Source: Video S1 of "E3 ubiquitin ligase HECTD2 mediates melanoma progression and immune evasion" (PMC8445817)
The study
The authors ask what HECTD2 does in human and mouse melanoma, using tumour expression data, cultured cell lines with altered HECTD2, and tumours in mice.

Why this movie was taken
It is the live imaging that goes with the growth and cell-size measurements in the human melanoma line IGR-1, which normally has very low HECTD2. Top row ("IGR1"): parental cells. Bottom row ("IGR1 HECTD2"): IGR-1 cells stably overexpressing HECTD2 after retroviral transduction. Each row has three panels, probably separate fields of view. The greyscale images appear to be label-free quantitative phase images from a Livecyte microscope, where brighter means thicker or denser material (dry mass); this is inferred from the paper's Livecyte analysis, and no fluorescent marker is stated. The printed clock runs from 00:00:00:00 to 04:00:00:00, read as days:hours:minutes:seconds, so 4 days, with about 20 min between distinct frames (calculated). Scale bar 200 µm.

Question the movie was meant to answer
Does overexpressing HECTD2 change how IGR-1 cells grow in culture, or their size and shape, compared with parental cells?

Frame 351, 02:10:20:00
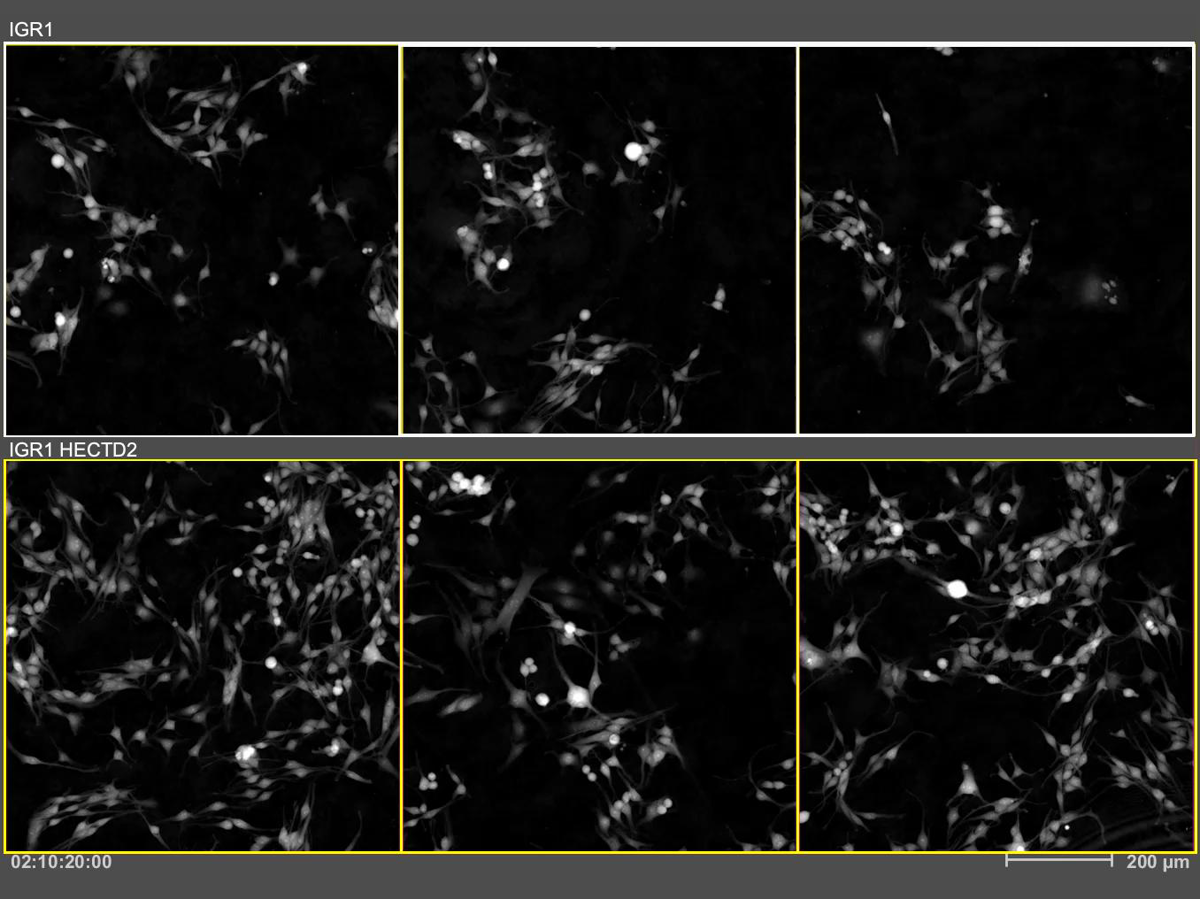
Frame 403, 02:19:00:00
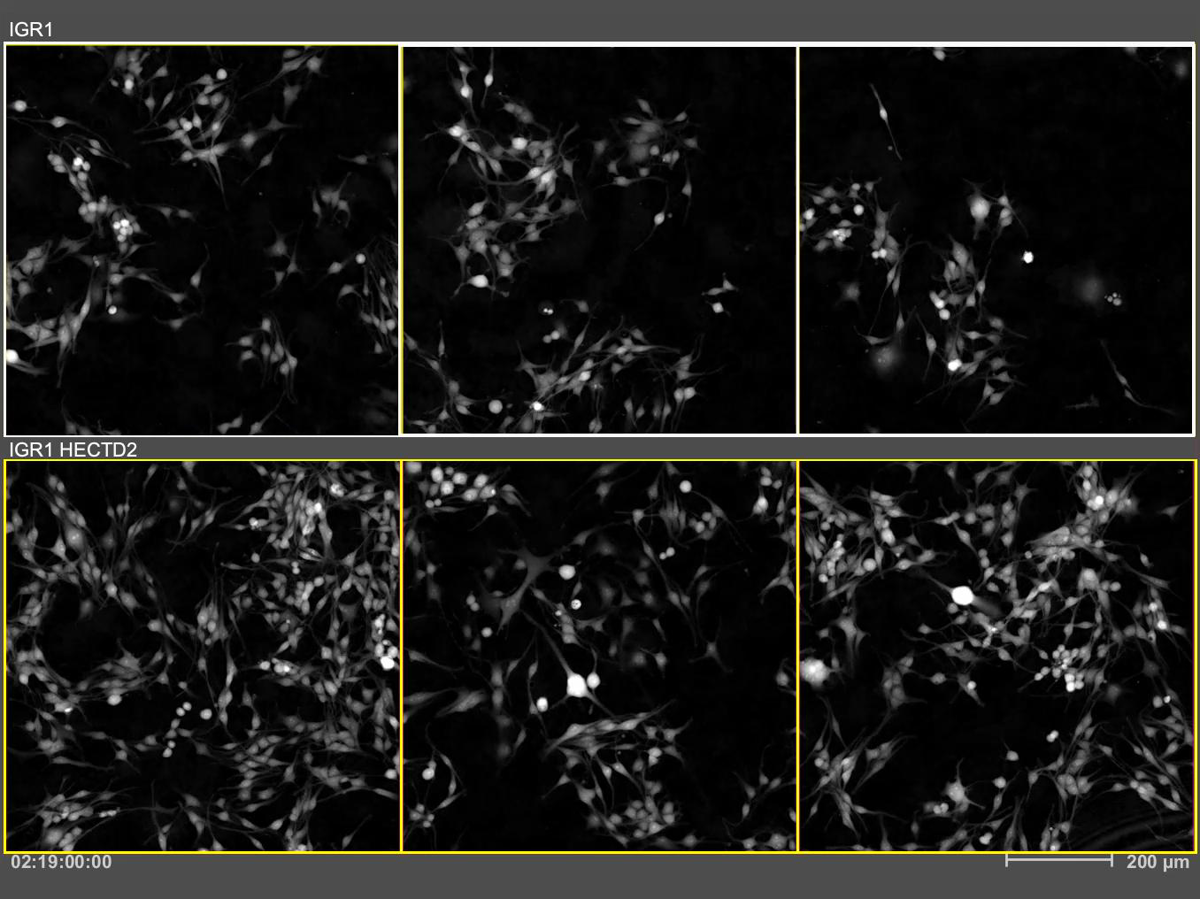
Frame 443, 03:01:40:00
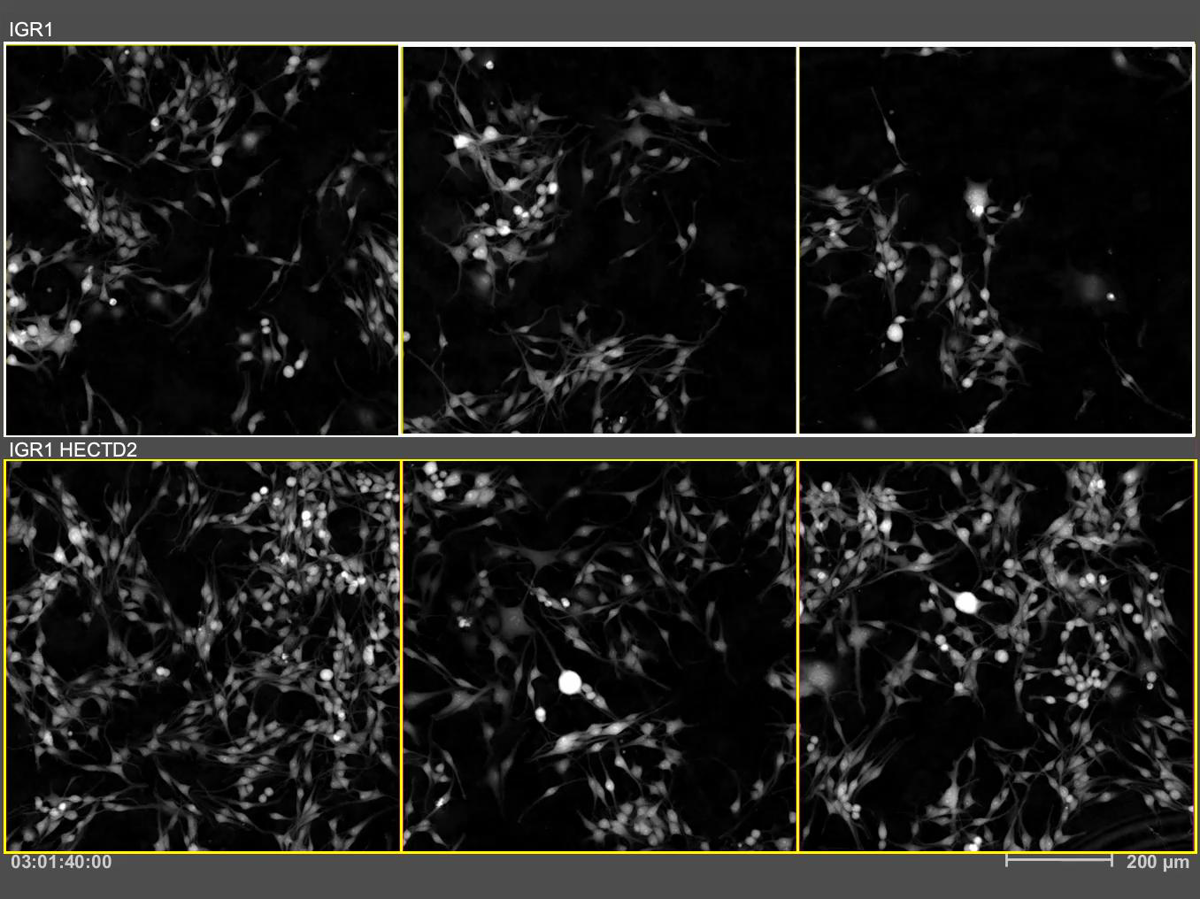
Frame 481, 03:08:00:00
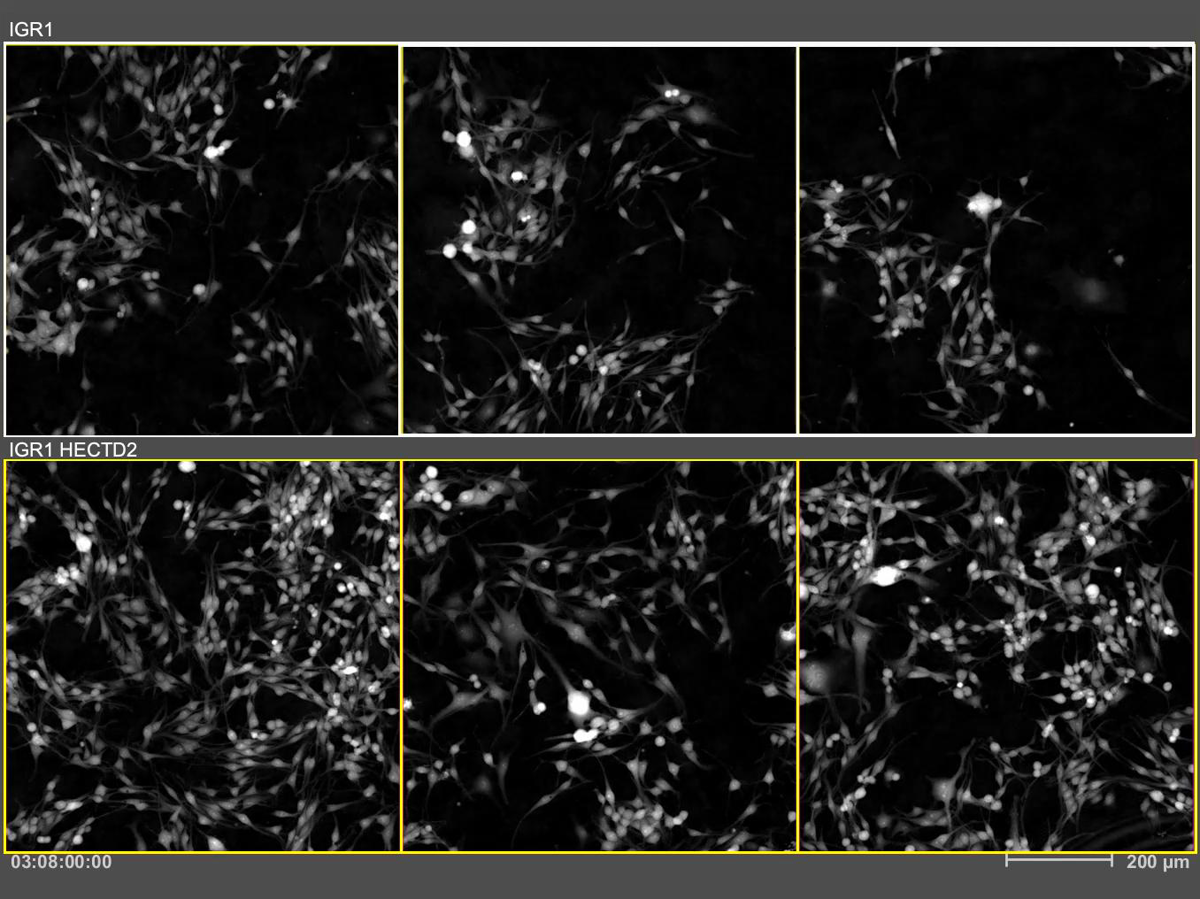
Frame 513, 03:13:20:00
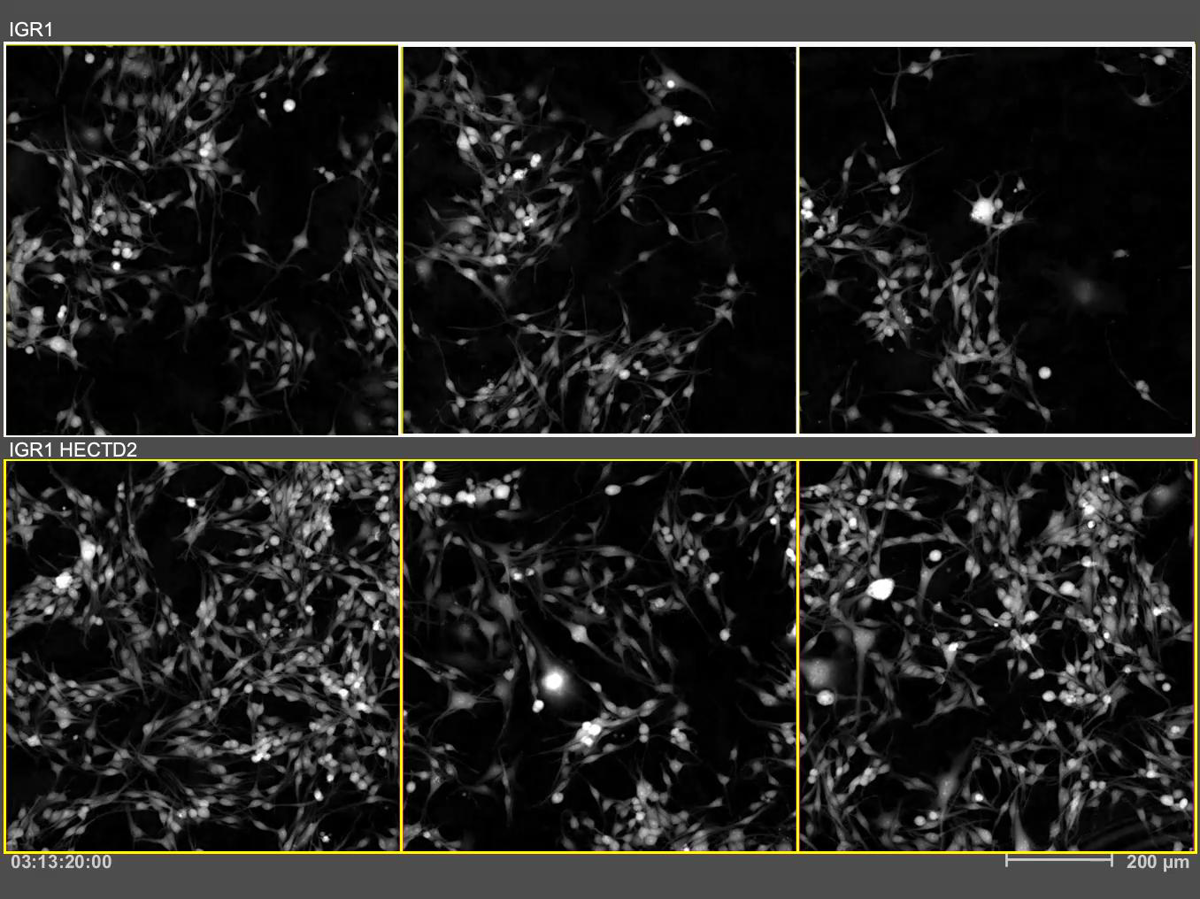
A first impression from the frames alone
A giant parental cell produces several cells, and one product divides again about 18 h later. Seen: a broad cell becomes a large sphere by 58 h, cleaves near 60 h into three or four round cells that spread, and a cell from that patch rounds near 75.7 h and cleaves at 78 h. Giants are often regarded as terminal, so fertile offspring would matter for how a tumour line keeps its diversity. Inference: multipolar or reductive division of a polyploid cell; neighbours may have joined the patch.

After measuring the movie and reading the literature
Giant melanoma cell splits three ways, stays fertile
In parental melanoma cells given no drug, one oversized cell, probably made by a division that failed to finish, split into three; one product was clearly seen to divide in two, and the other two appeared to round up for division as well.

What could not be tested comes first: the movie has no DNA, spindle or membrane marker, so polyploidy, a tripolar spindle and chromosome reduction are inferences. What follows is one pedigree.

Giant cancer cells are often treated as dead ends. The first reader noticed a parental IGR-1 giant that seemed to yield several cells, one of which divided again. Tracking bears this out. The giant became a smooth sphere by 58 h, blebbed at 60.0 h and turned into three large bodies, not four; the apparent fourth is a neighbour dividing beside it. The lowest product, followed in every frame across 397-443, left the patch, rounded at about 75.5 h and cleaved in two at 78.0 h.

Two things go beyond the first reading. The other two products also appear to round, at 84.2 and 92.8 h, although they were followed more coarsely through a crowded patch. Neither was seen to finish: one became lobed and respread over other flat cells, the other was partly out of the field as the movie ended. The count is 3 of 3 rounding, 1 of 3 completing. And the giant has a visible origin: at 37.8 h a rounded cell was pinched into a dumbbell, then respread as one body with two domains, most simply a failed cytokinesis. Overlapping neighbours later came away or divided alone, making fusion less likely.

The products measured 26-28 um at their next mitosis, against 17-20 um for neighbours and about 30-33 um for the giant. Ordinary size was not restored, so the movie gives no support to 'reductive'. The giant and first product took 2.0-2.3 h in mitosis, but the other two and the predecessor took 0.8-1.2 h, so slow mitosis is not a family trait.

Does it repeat? Of 18 size-selected strips, two more looked three-way, one in each row, and neither yielded a proven fertile product; one patch later showed fragments. Video S2 gave none, with a weak detector. No link to HECTD2 is claimed.

The source paper's Fig. 2 and the text and supplements searched report growth and size, not these cells. The biology is known: spontaneous tripolar mitosis in MCF10A gives surviving, clone-forming products, failed cytokinesis favours multipolar division after heat shock, and oncogenic BRAF causes cytokinesis failure in melanocytes. What remains new is a single continuous melanoma pedigree. A nuclear and membrane marker would settle ploidy and whether such families persist.

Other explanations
1) The giant was a cluster. Against: one smooth sphere for about 12 frames, from one flat body followed back to 37 h. About 0.03.
2) A migrated in. Against: continuous with the lowest large domain; incomers seen are much smaller. About 0.05. For B or C, mistaken identity is more possible, about 0.2.
3) Cell fusion made the giant. Against: overlapping neighbours later come away or divide on their own. For: crowding at 97-180, and reunion after the dumbbell is itself a merging of sisters. Fusion of unrelated cells about 0.12.
4) The three bodies were lobes of one cell. Against: A isolates by about 437, B and C look apart by about 484. About 0.05 for A; for the later B and C mitoses failed separation is about 0.5 each.
5) Amitotic budding or neosis. Against: full rounding, blebbing and near-equal cleavage. About 0.03.
6) Splice or display artefact. Against: continuous frame differences, normal divisions alongside. About 0.01.

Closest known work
NEAREST OPENED: PMC13325660 (passages), CIN-seq on spontaneous tripolar mitosis in MCF10A: about 1-2% of mitoses, 99.4% of tripolar cells survive over 24 h or to next mitosis, clones grow out, often preceded by cytokinesis failure. SAME: spontaneous, viable, cycling products. DIFFERS: mammary line, nuclear dye, sequencing. It cites Telentschak 2015 (glioblastoma; not found in PMC, a check, not opened) for daughters completing later mitoses. LEFT AS NEW: one label-free pedigree in a melanoma line, from failed division to three-way cleavage to a product's own division.
PMC6721694 (passages): heat-shocked MGC-803 and MCF-7; cells from failed cytokinesis more often divide multipolarly. Same route, different trigger.
PMC9287415 (passages): BRAF V600E causes cytokinesis failure and binucleate tetraploid melanocytes. Same lineage; no fertile three-way pedigree in passages read.
PMC3071733 (passages): asbestos-treated cells, tripolar division to three interphase cells, some fusing.
PMC2289843 (passages): near-random chromosome allotment; cites colorectal work where products rarely form clones, which cuts against general fertility.
PMC9957731 (passages): giant ovarian cancer cells, multipolar endomitosis and progeny.
PMC5355243, PMC4891019: abstracts only, binucleate intermediates and multipolar division.

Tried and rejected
Four products: rejected, the fourth is a dividing neighbour. A as an outsider: rejected by tracking. Fusion with neighbours at 97-180 and 235-277: unlikely, they come away or divide alone. Dry mass: not attempted; spheres saturate at 255 and flat cells overlap. Prolonged mitosis as a family trait: rejected, B, C and the predecessor took about 0.8-1.2 h. Rate of giants or HECTD2-versus-parental comparison: not claimed, because the scan also picks up persistent clumps. Second pedigree: tried on two candidates, not obtained. Video S2 negative carries little weight.

